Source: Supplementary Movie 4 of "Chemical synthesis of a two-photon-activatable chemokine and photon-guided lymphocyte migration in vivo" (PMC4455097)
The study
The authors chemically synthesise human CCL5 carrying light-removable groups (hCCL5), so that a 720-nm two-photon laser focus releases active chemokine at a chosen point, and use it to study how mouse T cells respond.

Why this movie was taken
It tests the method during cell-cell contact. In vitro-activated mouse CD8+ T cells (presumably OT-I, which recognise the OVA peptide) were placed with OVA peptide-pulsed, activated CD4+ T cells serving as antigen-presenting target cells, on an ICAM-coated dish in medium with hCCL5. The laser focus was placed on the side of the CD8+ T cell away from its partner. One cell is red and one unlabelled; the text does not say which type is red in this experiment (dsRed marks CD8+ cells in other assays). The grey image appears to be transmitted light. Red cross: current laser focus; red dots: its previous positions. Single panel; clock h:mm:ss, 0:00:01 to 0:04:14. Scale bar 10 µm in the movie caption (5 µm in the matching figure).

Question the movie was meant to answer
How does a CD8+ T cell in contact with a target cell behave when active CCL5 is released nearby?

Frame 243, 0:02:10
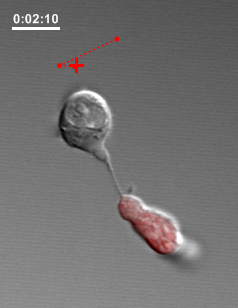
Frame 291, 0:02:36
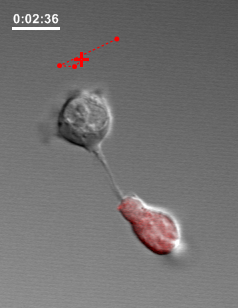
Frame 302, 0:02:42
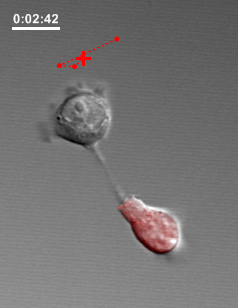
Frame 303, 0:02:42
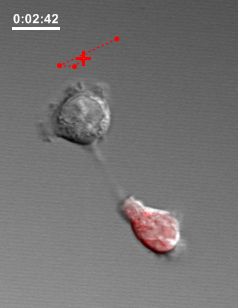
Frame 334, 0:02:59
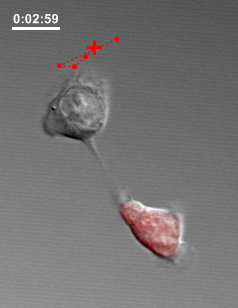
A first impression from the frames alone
Both cells stall, then restart protrusion away from each other within about 20 s. Seen: both cells round up or shorten up to about 2:25. The unlabelled cell then ruffles from about 2:27. The labelled cell replaces its raised, blurred front with a flat lamella by about 2:47 and becomes angular by 2:54. Each crawls directly away from the tether, which leaves from its rear. Established elsewhere: local membrane tension can suppress protrusion, and some cell types repolarise away from each other after contact. Inference: the tether, or contact-triggered repulsion, may set a mirrored rear in both cells, so the unlabelled cell's front need not be purely CCL5-driven. Diffusing CCL5 acting on both cells is another possible shared trigger. The focal change at 2:42 makes the labelled cell's exact restart time uncertain.

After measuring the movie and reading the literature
Two tethered T cells separate; shared restart unproven
In one filmed pair, two T cells joined by a thin membrane strand both resume crawling apart, first along the line between them, but the second restart cannot be timed well because the focus jumps, and the first cell's front then swings towards the chemokine source.

What cannot be tested comes first. There is one separating pair (1 of 1), no laser-off or off-axis control for it, no tether cut and no z-stack. Coordination between the cells and its cause are therefore untested.

Two activated T cells, nearly separated, stay linked by a membrane strand while a laser releases CCL5 beyond the unlabelled cell. Both restart. The unlabelled cell is still until about 2:24 and then moves away steadily, though a coarse tracker puts this at 2:38. The red cell cannot be dated well. Its ruffles and flat skirt appear in the single frame of a focal step, its front breakpoint follows by 6-11 s, and its body breakpoint wanders from 159 to 186 s. One texture measure did not register that step. Earlier focal steps alone shift the red centroid by about 12 px. The stated 20 s interval is neither secured nor excluded.

Direction gives evidence both ways. For a shared axis, the unlabelled cell's first 24 s of displacement points at -30 degrees, as the tether predicts (-31), and not at the laser (-6); red later travels within 3 degrees of the pair axis. Absorption of the stalk could produce part of the first result. For CCL5 guidance, the unlabelled cell's path then turns to -8 and finally +26, and its front ends at +22 to +28 with the laser at +33 and the anti-tether line at -29, while the tether persists. The laser was moved by hand and briefly lagged behind the front, so even this alignment is not proof of cause.

The red cell did not make a new polarity: it had a far-side lamella in the first frame and kept a raised far-side protrusion during its stall, although its early path was about 30 degrees off its later one.

Of four other movies opened, none has a second separating pair. The Movie 3 contact holds; in Movie 7 a lone cell rounds up and makes a new front near the laser, so a partner is not required for that sequence.

The paper reports the T cell's regained response on dissociation and shows this pair in Fig. 2d without comment on the partner. Fig. 3 and the supplement do not show it. Synchronised separation is known in fly hemocytes, and resumed motility after a synapse in T cells.

I judge independent restarts most likely (about 60%), with a tether or contact contribution possible (about 25%). Many pairs, with the focus at right angles to the pair axis, would decide it.

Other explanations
1. Contact repulsion, or a rear set by the tether, in both cells (about 25%). For: initial unlabelled displacement at -30 versus -31 anti-tether; red within 3 degrees of the pair axis; tether leaves from both rears. Against: the unlabelled front later lies 50-60 degrees off axis towards the laser; red was polarised to the far side before the stall; onset lag is not measurable to the precision needed. A tether could fix the rear while CCL5 steers the front.

2. Tension in the link stalls both cells and its relief restarts both (about 10%). For: slow phase while the link thins to one strand. Against: strand persists and lengthens during the restart; no tension measured.

3. Diffusing CCL5 triggers both (about 5%). For: shared medium. Against: red is about 180 px from the laser versus about 62 px for the unlabelled cell and moves away.

4. The near-simultaneity is made by focal change. Compatible with any of the above; about 50% that it sets the apparent red onset. For: red ruffles appear in single frame 303. Against: red body advance after about 3:00 is real; one texture measure ahead of red showed no step at 303 (3.74 to 3.75).

5. Stage drift cannot explain both cells moving in opposite directions.

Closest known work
PMC4398973 (nearest for the linked-restart idea; opened at passages): colliding fly hemocytes retract together, 32 ± 22 s after microtubule alignment, then repolarise away through coupled actin and stored tension. Same: paired timing and moving apart. Differs: other cell type, direct lamellar contact, many collisions, sudden recoil. What would be left as new: a tethered T-cell pair doing this; shown in 1 pair only and not established.

PMC4455097 (source, opened): same pair; reports the T cell's recovered response, not the partner's restart.

PMC7049817 (opened at passages): T cells stop at a synapse, then polarise and resume motility. Same sequence for single T cells on antigen-presenting surfaces; no partner's restart, no tether.

PMC4900667 (opened at passages): raised membrane tension inhibits neutrophil protrusion at long range; tethers are AFM probes there, not natural links.

Search only, not opened: PMC9314668, PMC5788888 (nanotube reviews), PMC7614748 (CTL disengagement).

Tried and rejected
My first report used a front mask clipped by the drawn laser trail, which could bias the front angle. It was rerun with inpainting, two thresholds and convex hulls: the shift towards the laser remains but is smaller (+22 to +28, not +30). The new displacement test went partly against my reading (first 24 s along the tether axis), so the verdict moved from 'not supported' to 'cannot tell'. Whole-pixel tracking sticks at slow speeds and is reported but not preferred. The texture measure at frame 303 showed no step, against the focal reading. Scale-bar counting failed, so lengths stay in pixels. Unlabelled-cell traces before about 80 s contain mask jumps and are not used.

